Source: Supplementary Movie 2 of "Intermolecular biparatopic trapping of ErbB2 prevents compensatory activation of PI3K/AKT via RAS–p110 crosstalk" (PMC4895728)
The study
The authors compare biparatopic DARPins (engineered proteins made of two linked binding units that attach to two different sites on the receptor ErbB2) with ErbB2 antibodies such as trastuzumab, and test how ErbB2-overexpressing breast cancer cells respond.

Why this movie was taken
It is one of a pair of time-lapse movies; the other shows trastuzumab. Here BT474 human breast cancer cells, seeded 24 h earlier in a 12-well dish, were treated with 100 nM of the DARPin 6L1G. Single panel: bright field (grey) with two fluorescent overlays. Green is Annexin V-Alexa488, reporting phosphatidylserine exposed on the cell surface (early apoptosis); red is propidium iodide, reporting loss of membrane integrity (late apoptosis). Lumascope 600 microscope, stated as one image every 5 min for 48 h; the printed clock, bottom left and partly overprinted, spans about 49.7 h, and many file frames are duplicates. No scale bar.

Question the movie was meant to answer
Do the cells become labelled by either marker during treatment with 6L1G, and if so when, where and in how many cells?

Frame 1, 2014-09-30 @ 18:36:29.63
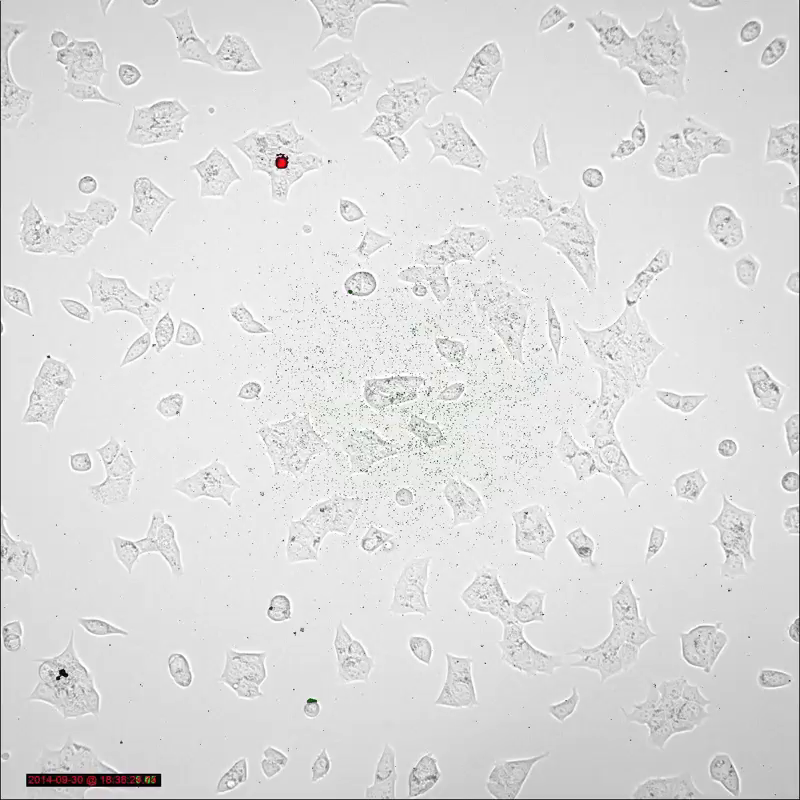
BT474 cells are breast cancer epithelial cells that carry extra copies of the ErbB2 gene and crowd their membranes with the receptor. From other work, ErbB2 has no known ligand of its own; it pairs with itself or with ErbB3 and drives PI3K-Akt and MAPK signalling, on which these cells depend for growth and survival. 6L1G binds two sites on ErbB2, so it could link receptors together or hold them in arrangements that signal poorly. The movie tests whether the cells then die. In a living cell, flippases keep phosphatidylserine on the inner leaflet; apoptosis exposes it to Annexin V, and propidium iodide reaches nucleic acid only once the membrane leaks.

At the start the population is largely intact. Most cells are attached and spread, many in small cohesive islands with the angular edges of adherent epithelium, and they carry neither marker. Scattered round cells are probably mitotic or weakly attached, since nearly all are unlabelled too. One compact propidium iodide-positive body lies on an island, probably a cell that died before or during plating, and Annexin V marks only tiny spots beside a few rounded cells. The fine central speckle ignores cell outlines, so it is background rather than exposed phosphatidylserine.

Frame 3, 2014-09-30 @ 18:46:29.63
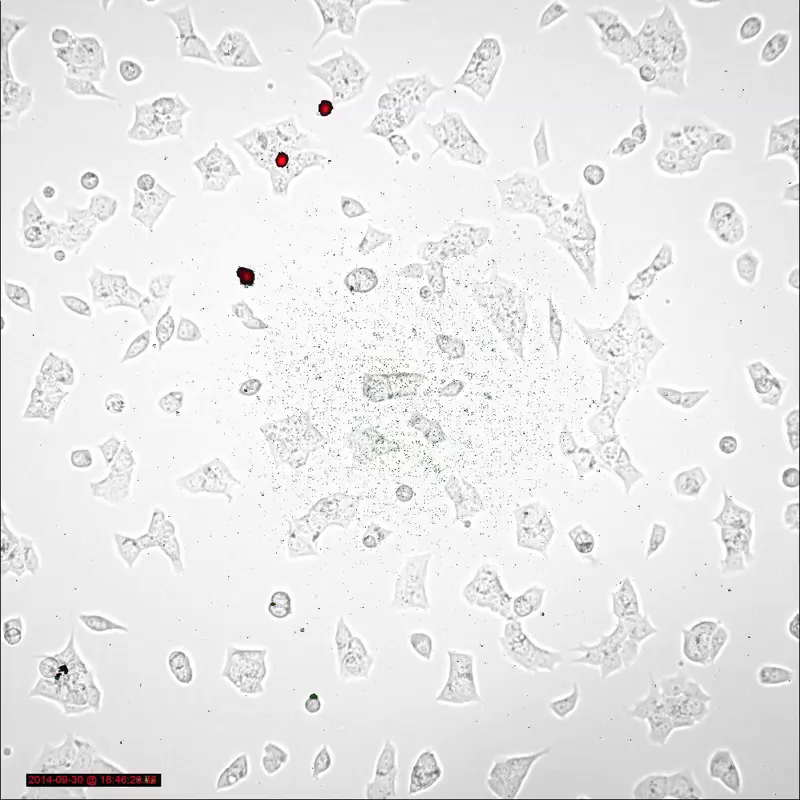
The attached BT474 cells show no death response in these ten minutes: the islands keep their spread, angular shapes and neither marker appears on them. Two more propidium iodide-positive bodies are present, but they lie on substrate that was bare at the start, one beside an island and one in the open. No cell at those sites was seen to round up and leak, and another such body appeared briefly at the field edge and then vanished. They are therefore probably already dead cells drifting or settling in the medium, perhaps stirred up when the DARPin was added. Several unlabelled round cells also turn up in formerly empty gaps, which fits the same settling. The dead body on the first island stays put.

Ten minutes is probably long enough for 6L1G to begin binding surface ErbB2, but apoptosis after lost survival signalling usually takes hours. The crisper internal detail is mostly a focus change, so it does not show vacuolation.

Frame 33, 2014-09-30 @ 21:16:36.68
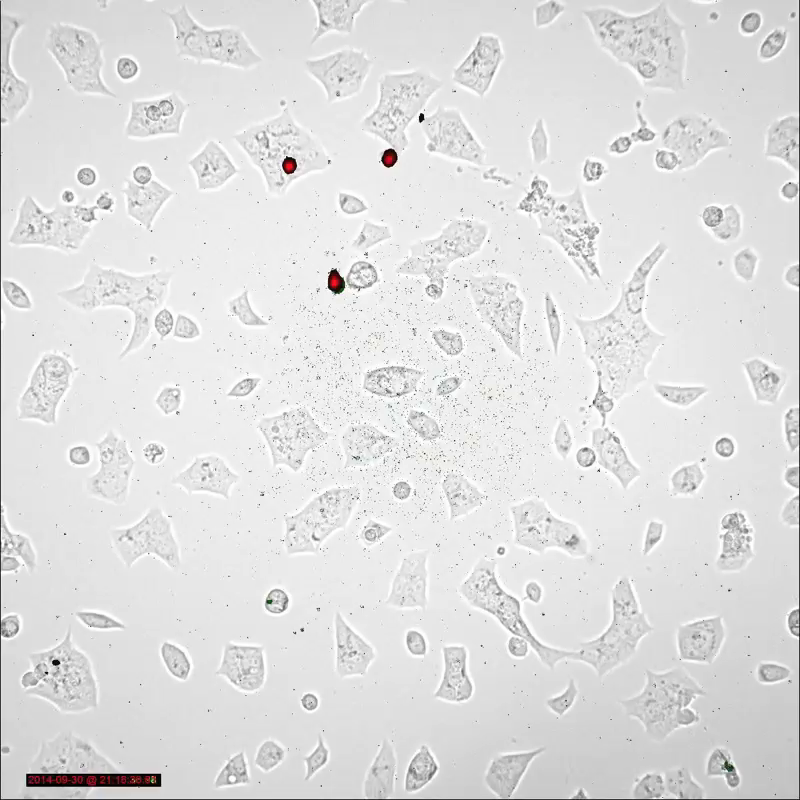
A few BT474 cells now begin to die visibly, while at least one divides and most stay attached. In the last 40 minutes or so, an island right of centre that had been spread and smooth-edged erupts into rounded blebs at both ends. The lower tip of the large island beside it parts from its neighbour and shrinks into a dark, blebbing remnant, and in the last image a cell toward the lower right blebs too. In apoptosis generally, caspase-cleaved ROCK1 drives actomyosin contraction that pushes such blebs out. That is the likely cause here, though the frames do not show it. These cells carry neither marker, so shape change is running ahead of detectable phosphatidylserine exposure and leakage. Annexin V newly marks a small patch on one shrunken cell near the lower right edge.

Rounding need not mean death. On the lower-right island a cell rounds up, stays round for about 35 minutes and splits in two within five, as in mitosis, and the two bodies begin to flatten. A loose round cell at upper right shows a central line like a metaphase plate for about an hour, blebs and has not divided. Two propidium iodide-positive bodies glide over bare substrate, one now resting against a round cell, so they are loose dead cells. Whether 6L1G causes the blebbing cannot be judged from these frames.

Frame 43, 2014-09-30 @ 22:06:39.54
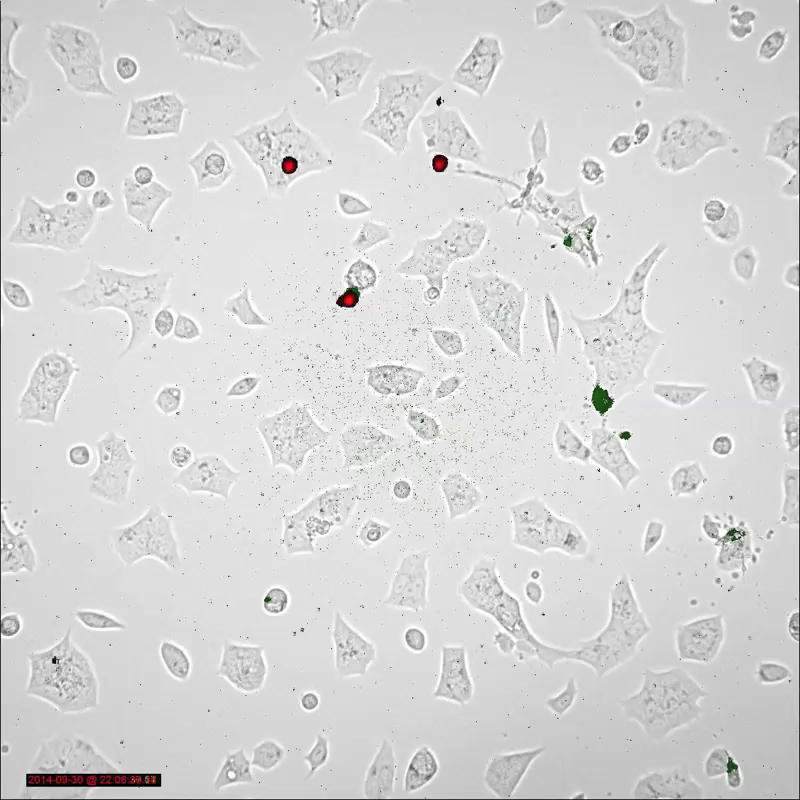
The dying BT474 cells have now moved from blebbing to exposing phosphatidylserine. The small, shrunken remnant at the lower tip of the large island right of centre goes from barely marked to Annexin V over almost its whole surface within a few images, then stays bright. So fast a switch probably reflects caspases activating a scramblase and disabling flippases, as in other apoptotic cells. The island that had erupted into blebs keeps a spread centre while its ends collapse into strands, and it gains Annexin V only at its lower end. The blebbed cell toward the lower right scatters fragments and is marked last. Both therefore support blebbing before detectable exposure. None takes up propidium iodide, so their membranes still exclude the dye.

Death remains confined to a few cells. On the lower-right island the two bodies from the recent split have flattened back smooth and unlabelled, which completes a division. Paired round cells on an upper-left island flatten in the same way and single cells round up on other islands, so the cell cycle is probably still running in several places. The loose propidium iodide-positive bodies merely drift.

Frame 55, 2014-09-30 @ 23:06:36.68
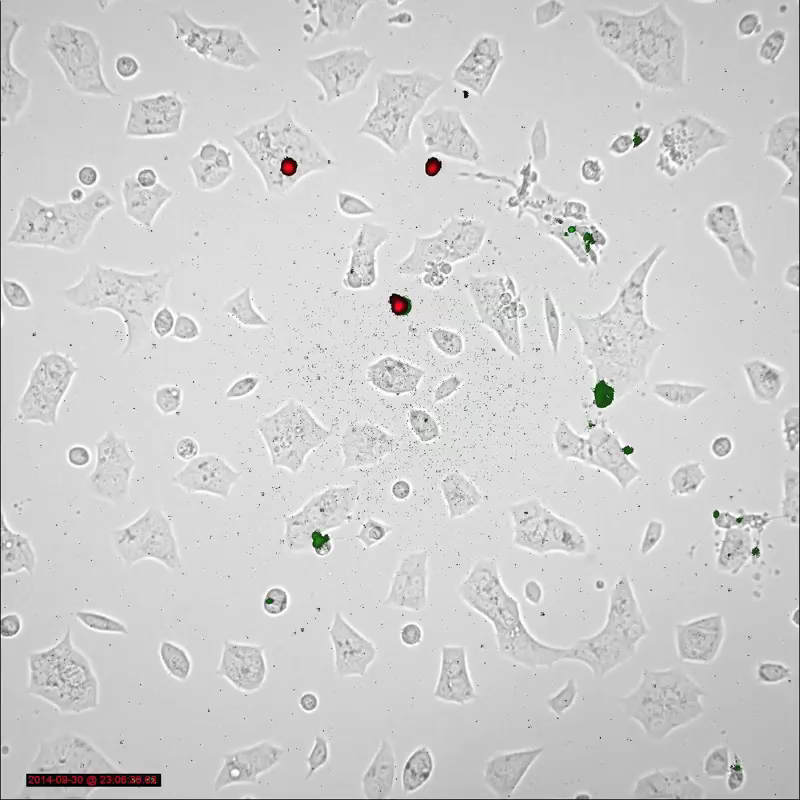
More BT474 cells are entering apoptosis, each on its own schedule inside an otherwise intact island. On two central islands, a single cell breaks into a cluster of blebs within about 10 to 20 minutes while its neighbours stay spread. The left-hand one had already stood round at its island's edge for nearly two hours, so it probably died from a stalled mitosis rather than from a fresh contraction. The right-hand one rounds and blebs almost at once. Similar blebs erupt on an upper-right island. Rounding therefore has two outcomes here, division or death, and shape alone does not predict which.

Below centre, a cell already blebbed an hour ago gains Annexin V only after roughly 40 minutes, again placing phosphatidylserine exposure after blebbing. One of a pair of small upper-right cells is also newly marked. No attached cell takes up propidium iodide, and the brightly marked island-tip cell still excludes it after an hour and a half, which fits apoptosis rather than primary necrosis.

Survivors remain active: the round cell beside the drifting dead body flattens and joins a neighbour, and other round cells respread.

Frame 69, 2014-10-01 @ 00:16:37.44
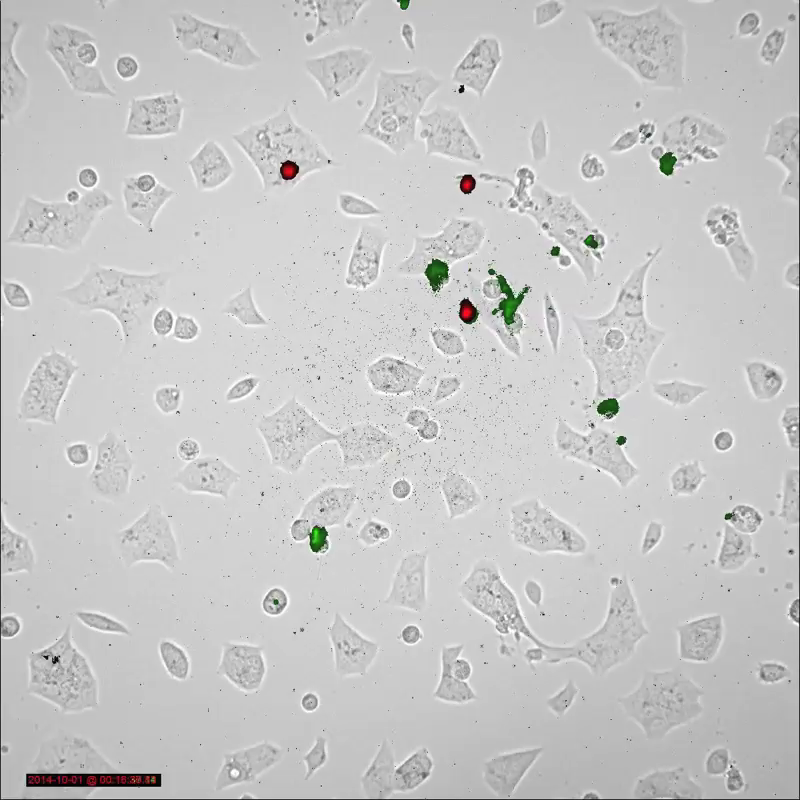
The two central BT474 cells that had broken into blebs now expose phosphatidylserine, Annexin V reaching the right-hand one within about 10 minutes and the left-hand one roughly 15 to 20 minutes later. Each signal starts as spots and takes some 30 minutes to spread over the bleb cluster, slower than the abrupt switch at the island tip. The upper-right island gives rise to a similarly marked body. All exclude propidium iodide, as does the tip cell after more than two and a half hours; the only positive bodies are still the loose ones and the one on the first island.

Death keeps recruiting single cells: fresh blebs erupt on the large crescent-shaped island and on an elongated right-hand pair. The island that first blebbed is again smooth in outline, with only small marked remnants on it, so death there was limited to a few of its cells.

Near the centre, one cell pinches over about 20 minutes into two adjoining round bodies, which looks like division. On the large island right of centre a cell rounds up amid flat neighbours, as on entry to mitosis. 6L1G has not visibly stopped every cell cycle.

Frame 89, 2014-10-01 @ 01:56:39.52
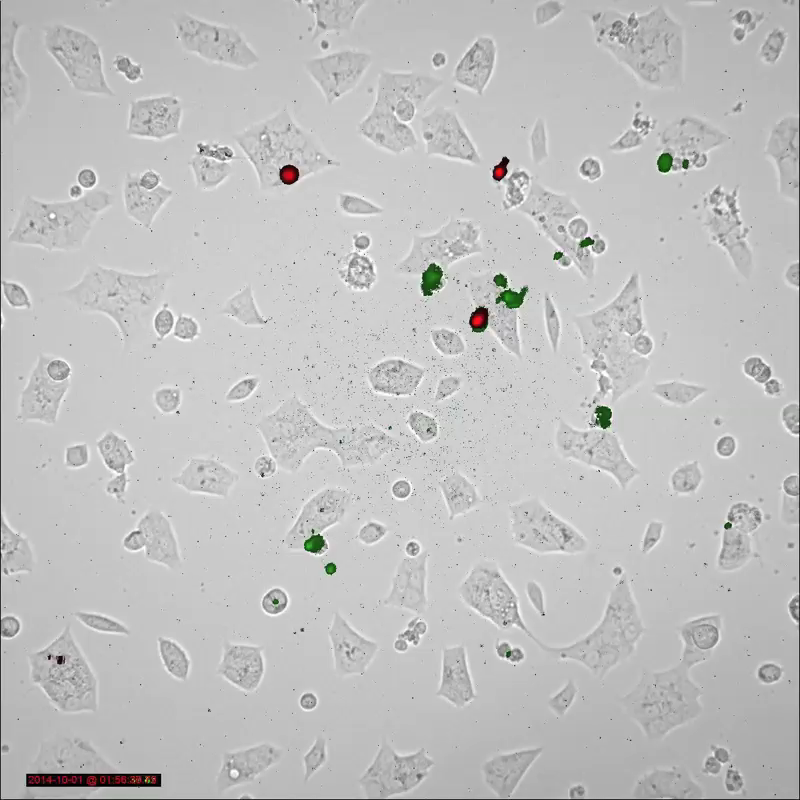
The population is dying and dividing at the same time. An upper-left cell and the left corner of the large top-right island erupt into blebs, and a spread cell left of the first central pair rounds up, buds off a smooth lobe and blebs. None of these binds Annexin V yet. New label is confined to small bodies, including one shed by the dying cell below centre and one beside the crescent-shaped island, whose main body is smooth again.

On the long island right of centre the changes are mitotic. A cell that has stayed round for about an hour splits within five minutes into two daughters, and these flatten into the island over the next 20. A second cell rounds up at its lower edge and splits about 35 minutes later, and two more round up on its right side. The transient lobes are daughters, and dividing cells also bleb at cytokinesis, so a lobed outline alone does not diagnose apoptosis [PMC6391022].

Cells marked earlier compact but still exclude propidium iodide, the island-tip cell after more than four hours, so membrane failure is slow. The upper loose dead body moves toward a blebbed island tip as the thin process between them shortens, probably towed by its retraction. The two round central cells now look like one flattened cell, so that division may have failed.

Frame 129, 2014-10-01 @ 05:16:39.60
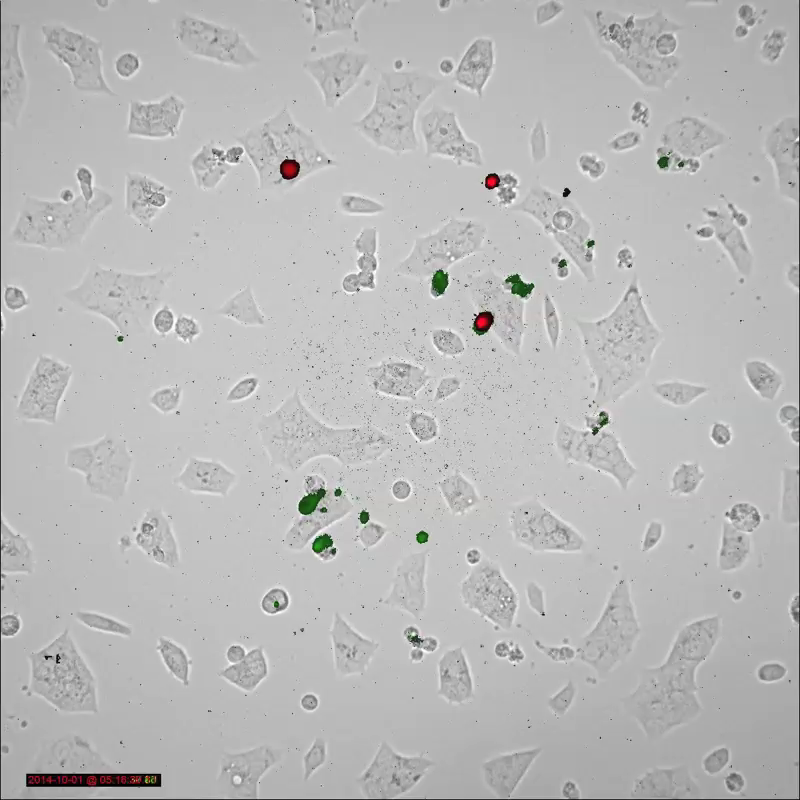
The BT474 population is now split between cells that complete apoptosis and islands that go on dividing around them. On the island below centre, beside its already marked cell, a second cell erupts into blebs about an hour in. Annexin V appears as spots an hour or so later, then covers much of that cell within about 30 minutes, while the rest of the island flattens again.

On the long island right of centre the remaining round cells split and flatten, leaving it smooth and unmarked. On the top-right island a cell rounds up, splits into two blebbing daughters within about 30 minutes and flattens, while the corner that had blebbed stays a mass of blebs. At upper left, the cell beside the blebbed one also rounds and divides, as Annexin V comes and goes on the blebs above it. A dying cell therefore does not commit its island.

The spread cell left of the first central pair respreads for over two hours, then ends as a chain of rounded lobes without label. Annexin V fades to patches on the island-tip cell after about seven and a half hours and nearly vanishes from two newly labelled clusters, probably through shedding of fragments or bleaching. No newly dying cell takes up propidium iodide.

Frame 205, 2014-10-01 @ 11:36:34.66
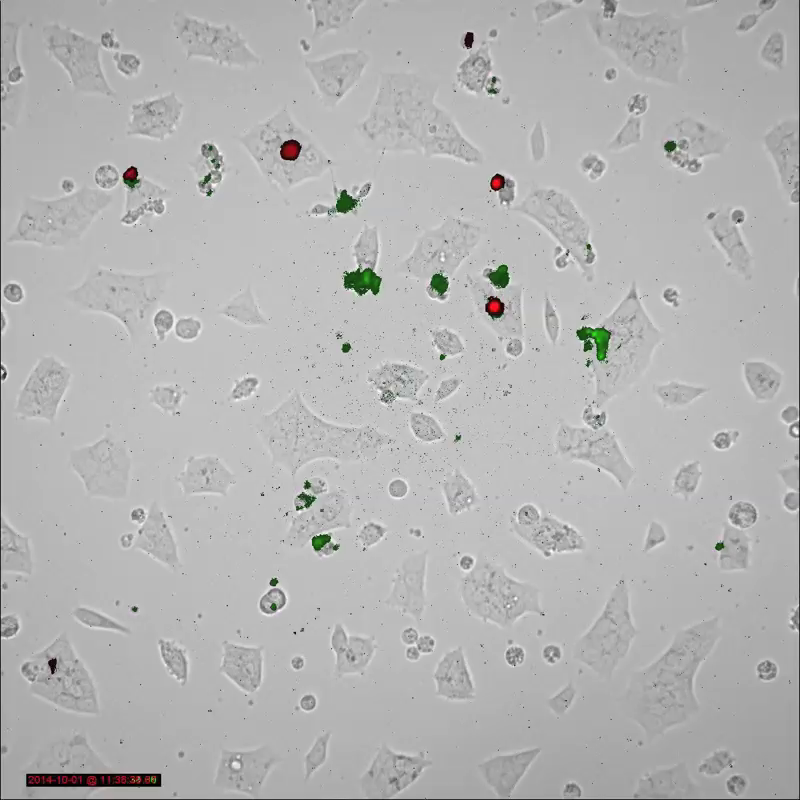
Apoptosis is claiming cells at island edges, and the first membrane failure in place is now clear. On a small upper-left island a rounded, textured body develops a spot of propidium iodide that fills it within about 25 minutes, some 14 hours into the movie. Annexin V shows only at its rim about an hour later, so this cell leaked before phosphatidylserine could be detected. Beside it a smooth round cell divides and its daughters flatten, so neighbours touching each other take opposite fates. Fainter propidium iodide at the top and lower left is less certain.

On the large island bearing the first marked tip cell, the left edge breaks into blebs and gains bright Annexin V within about an hour, while its body stays spread. Between the upper islands, a spindle cell rounds up, pinches an hour later as if to divide, becomes round again and then breaks into lobes, which bind Annexin V some four hours after rounding. A failed division is a probable trigger.

The tip cell loses its Annexin V without leaking. In the chain left of the central pair, the upper part respreads while the lower lobes become marked. Two upper islands join and the top-right island smooths, so adhesion persists despite 6L1G.

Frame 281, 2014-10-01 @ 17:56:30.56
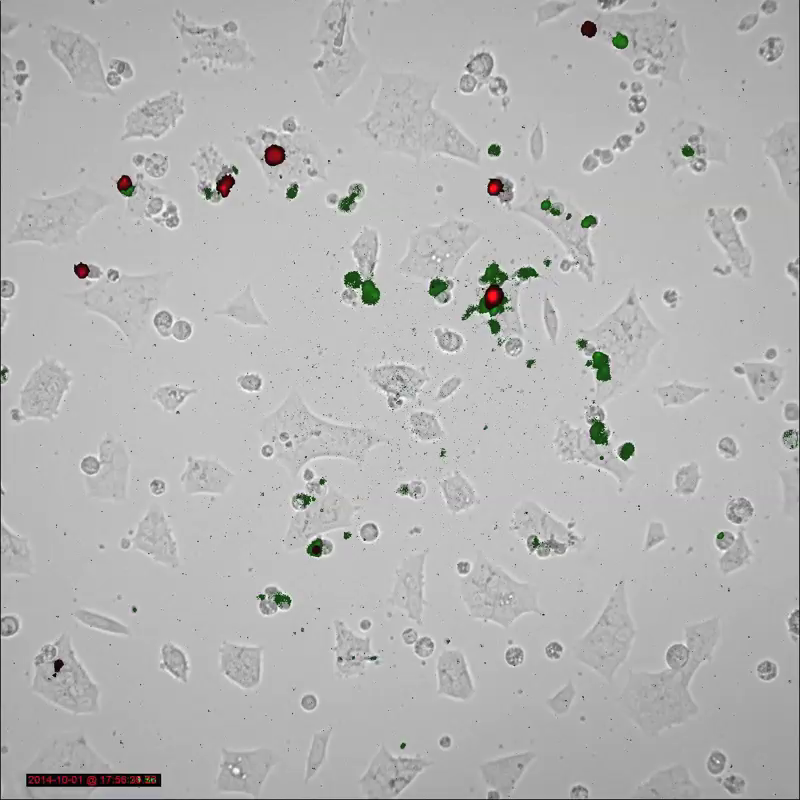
Apoptosis is now both recruiting more BT474 cells and reaching membrane failure in a few. On the central island carrying a dead body, cells bleb within about an hour, and Annexin V spreads around that body over the next. About four hours in, Annexin V also marks bodies on the island that first blebbed and on the one below the large right-hand island; the top-right island follows later.

Propidium iodide appears within an Annexin V-spotted cluster at upper left after nearly five hours, about seven hours after its label was first seen. It also fills the core of a marked cell below centre about 17 hours after that cell exposed phosphatidylserine. These are the clearest early-to-late transitions so far and suggest slow leakage, as in uncleared apoptotic cells elsewhere. A new positive body at left may have drifted in, and the faint positive body at the top is loose, since it glides to the top-right island.

Division continues beside this death. On the first island, next to its dead body, a round cell splits in two within ten minutes or so near the end of the interval, and the daughters bleb briefly. This is mitosis rather than break-up of the island. Many islands remain spread and unlabelled.

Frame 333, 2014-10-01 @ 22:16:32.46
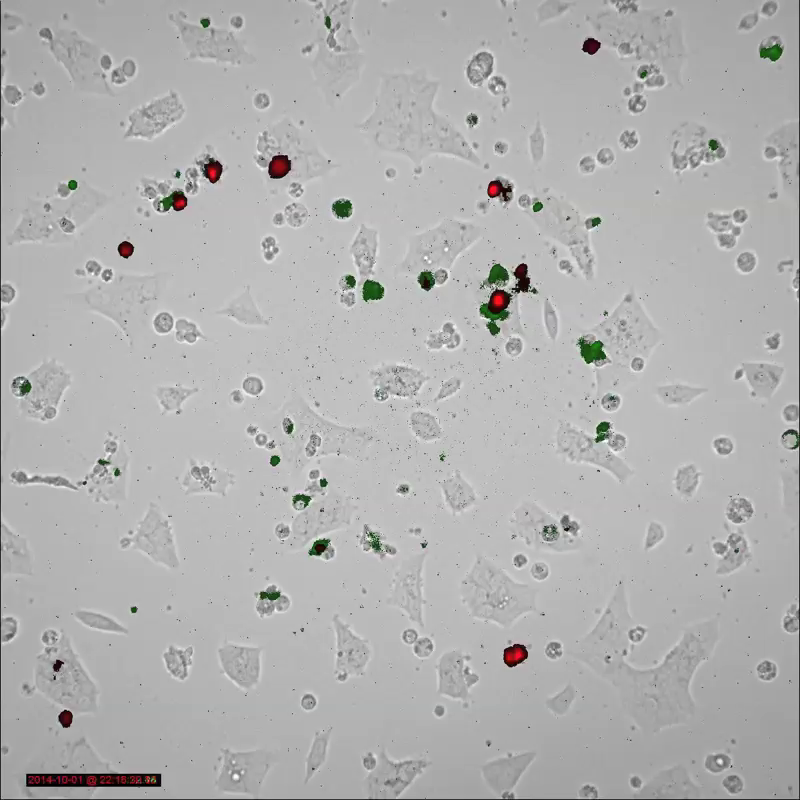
Membrane failure is catching up with phosphatidylserine exposure in a few BT474 cells, slowly in some and abruptly in others. The left-hand cell of the first central pair, marked by Annexin V for most of a day, compacts and gains a small, dim propidium iodide core. On the central island with the dead body, a cluster marked some five hours earlier loses its Annexin V and begins to leak about an hour in.

A round, unlabelled cell at lower centre, unmoved for over two hours, fills with propidium iodide within a single five-minute step, with no Annexin V stage seen. The dye lights two adjacent masses. So sudden a failure in place points to lysis, rather than a dead body landing there or slow late apoptosis.

Below the first central pair, a small cell rounds up and splits into two round bodies about an hour in. They never spread, and one breaks into lobes some 80 minutes later, so division there probably ends in death. On the large lower-right island a long-rounded cell also splits, then flattens unlabelled.

A left-hand island blebs and gains Annexin V spots over an hour later, and the elongated right-hand pair collapses into unlabelled lobes. The new dead body at left glides away, so it is loose. Many islands stay spread.

